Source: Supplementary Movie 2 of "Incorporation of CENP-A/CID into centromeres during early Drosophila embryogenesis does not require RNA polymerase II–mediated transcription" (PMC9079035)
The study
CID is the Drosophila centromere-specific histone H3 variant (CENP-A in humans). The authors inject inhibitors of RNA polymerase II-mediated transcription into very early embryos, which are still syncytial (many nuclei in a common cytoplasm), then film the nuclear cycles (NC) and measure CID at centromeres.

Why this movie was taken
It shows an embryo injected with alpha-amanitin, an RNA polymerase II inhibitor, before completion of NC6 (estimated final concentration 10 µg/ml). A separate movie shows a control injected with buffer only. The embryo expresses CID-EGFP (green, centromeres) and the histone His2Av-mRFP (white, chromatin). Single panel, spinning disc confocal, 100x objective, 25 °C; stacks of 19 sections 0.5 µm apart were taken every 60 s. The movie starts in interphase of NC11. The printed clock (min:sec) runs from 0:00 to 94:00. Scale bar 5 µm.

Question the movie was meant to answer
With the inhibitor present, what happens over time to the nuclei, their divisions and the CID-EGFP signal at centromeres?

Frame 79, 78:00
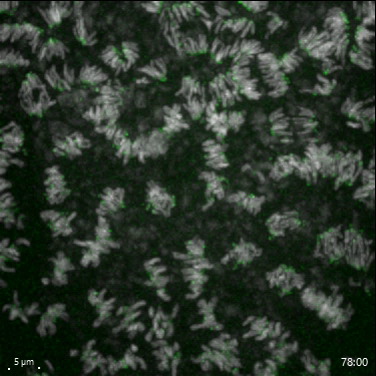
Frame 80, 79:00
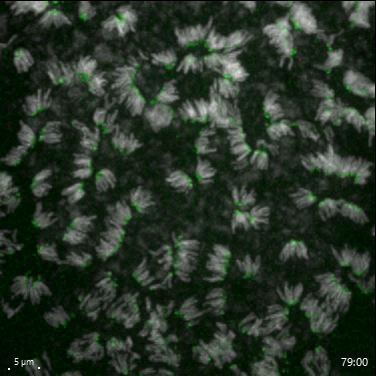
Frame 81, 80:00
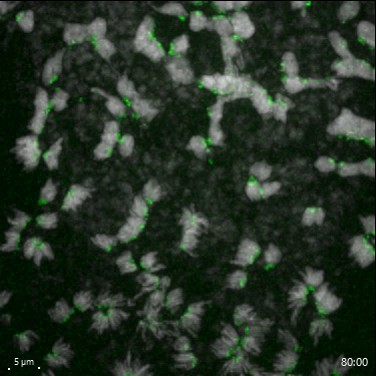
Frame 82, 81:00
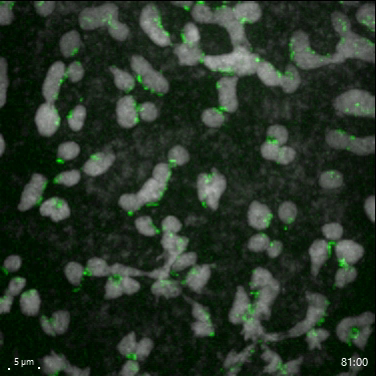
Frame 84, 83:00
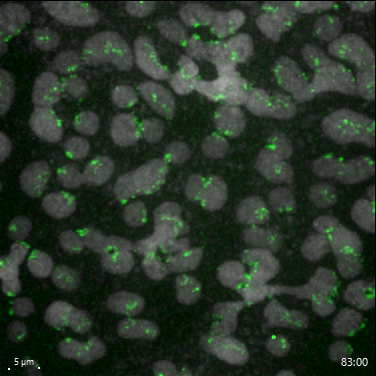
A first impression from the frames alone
Chromosome sets form rosettes around common CID centres, then ring-like or multi-lobed nuclei. Seen: from 79:00 non-sister sets meet with their CID edges inward, and at 80:00 lagging sets form starbursts with arms outward. At 81:00-83:00 trios and ring-like masses surround CID-lined centres. NC13 sets mostly stayed as separate pairs. Inference: neighbouring spindles share or crowd poles. Alternatives are monopolar spindles, which would also give CID-in, arms-out stars, or spindles viewed end-on. Nuclei at this density normally do not divide again, so simple lack of room for spindles may be enough without a specific furrow defect.

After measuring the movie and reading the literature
Chromosome sets cluster around shared centres in overcrowded division
In fly embryos with transcription blocked, some separated chromosome sets in an extra, overcrowded division gather with their centromeres pointing at a common centre and then form clustered or fused nuclei, possibly because neighbouring spindles collide at their poles.

What cannot be tested comes first: these movies carry no spindle or centrosome label and are projections at 60 s, so shared poles are an inference.

Embryos whose transcription is blocked enter an extra mitosis while still a syncytium. There, some separated chromosome sets end with CID, which marks the pole-facing side, directed at a centre shared with other sets. Stars appear at 80:00 and trios, rings and lobed nuclei follow at 81:00-83:00. A detector of compact convergent CID clusters finds 8/45 and 8/50 in amanitin M14 and 8/74 and 4/53 in triptolide M14, against 12/571 over M13 frames of four embryos. Looking at the 8 candidates in frame 81 leaves 5 distinct groups, only 2 of them three-lobed rosettes; 2 are false and 1 is a duplicate. The finding is real but rosettes are a minority among pairs facing each other and long merged plates.

Several measurements go against a sharp distinction. CID edges face other chromatin as often in buffer M13 as in M14, clusters touching separate masses overlap with buffer M13, and CID-to-CID facing at 79:00 is no higher than in amanitin M13. At least one star is a single tilted set. M14 is best seen as an extreme of the pole proximity that crowded anaphases already show.

The favoured explanation is collision or sharing of poles between neighbouring bipolar spindles, at about 0.6. Many plates split to two sides, and one of the two rosettes in frame 81 can be linked by eye to halves from different plates; the other could not be assigned. This speaks against monopolar spindles in general, not for each blurred set. The cause of the encounters is open. Random placement of spindles at NC14 density already brings 0.34-0.42 of poles near a stranger's pole, so crowding may suffice. DMSO M13, about 15% sparser, has many fewer multi-lobe clusters, but triptolide NC14 is denser and has fewer than amanitin, with one embryo each.

The source paper reports the highly abnormal M14 and displays merged nuclei in Figs 1a and 2a without naming this geometry in the passages read; Supplementary Fig. 1 covers M12 only. Neighbour spindle fusion in fly embryos with failing furrows is known (PMC10153138). What remains new is a counted example of CID-inward convergence in the transcription-blocked M14 of two embryos, a modest addition.

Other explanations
Crowding alone, poles only lying close: not excluded, and it may be enough (about 0.45 as the sufficient cause of the encounters; compatible with the best explanation). For: random orientation of 6-8 um spindles at observed positions already puts 0.34-0.42 of poles within 2 um of a non-sister pole in amanitin NC14, v 0.22-0.37 in DMSO NC13, 0.09-0.25 in buffer NC13, 0.44-0.47 in triptolide NC14. Against: DMSO NC13 is only about 15% sparser (69 v 81 nuclei) but has about a third of the multi-lobe clusters, and triptolide NC14 (96) is denser with fewer; one embryo each. 
Tilted or end-on single spindles: explains at least one star (38,245); against as general cause: trios from stars. About 0.12 as main cause. 
Monopolar spindles: against, two-sided splitting in many plates; not excluded for blurred lower-region sets. About 0.1. 
Multipolar spindles of large fused nuclei left from M13: such nuclei are present; contributor, about 0.15 as main cause. 
Imaging artefact: below 0.03.

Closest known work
PMC10153138 (passages opened), nearest: Bitesize-depleted syncytial embryos with unstable pseudo-cleavage furrows have spindles abnormally fused between neighbouring nuclei, and it says this is seen in many actin perturbations; it lists Callaini 1992 on cytochalasin-induced spindle fusion (not opened). Same: neighbour spindle fusion in the syncytial fly embryo. Differs: furrow defect in ordinary cycles, spindle label, not CID. 
PMC9079035 (source, passages opened): the abnormal M14 itself. 
PMC13197460 (passages opened): heat, nuclear crowding and asynchrony raise mitotic failures; passages read show no rosettes. 
PMC4359736 (passages opened): dynamin and metaphase furrows; passages read show no spindle fusion. 
Left as new: only the CID-inward geometry in the transcription-blocked M14, counted in two embryos. Edgar and Datar 1996, cited by the source for this M14, was not available, so it may already picture it.

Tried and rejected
CID-centred angular coverage: unusable outside matched stages (buffer M12 frame 20 scores 0.75, DMSO-like controls otherwise low). CID edge facing any chromatin and clusters touching disconnected masses: do not separate M14 from buffer M13. First random-placement null used over-counted NC13 nuclei; redone on interphase frames. Candidate detector: 2 of 8 false and 1 duplicate on checking frame 81.

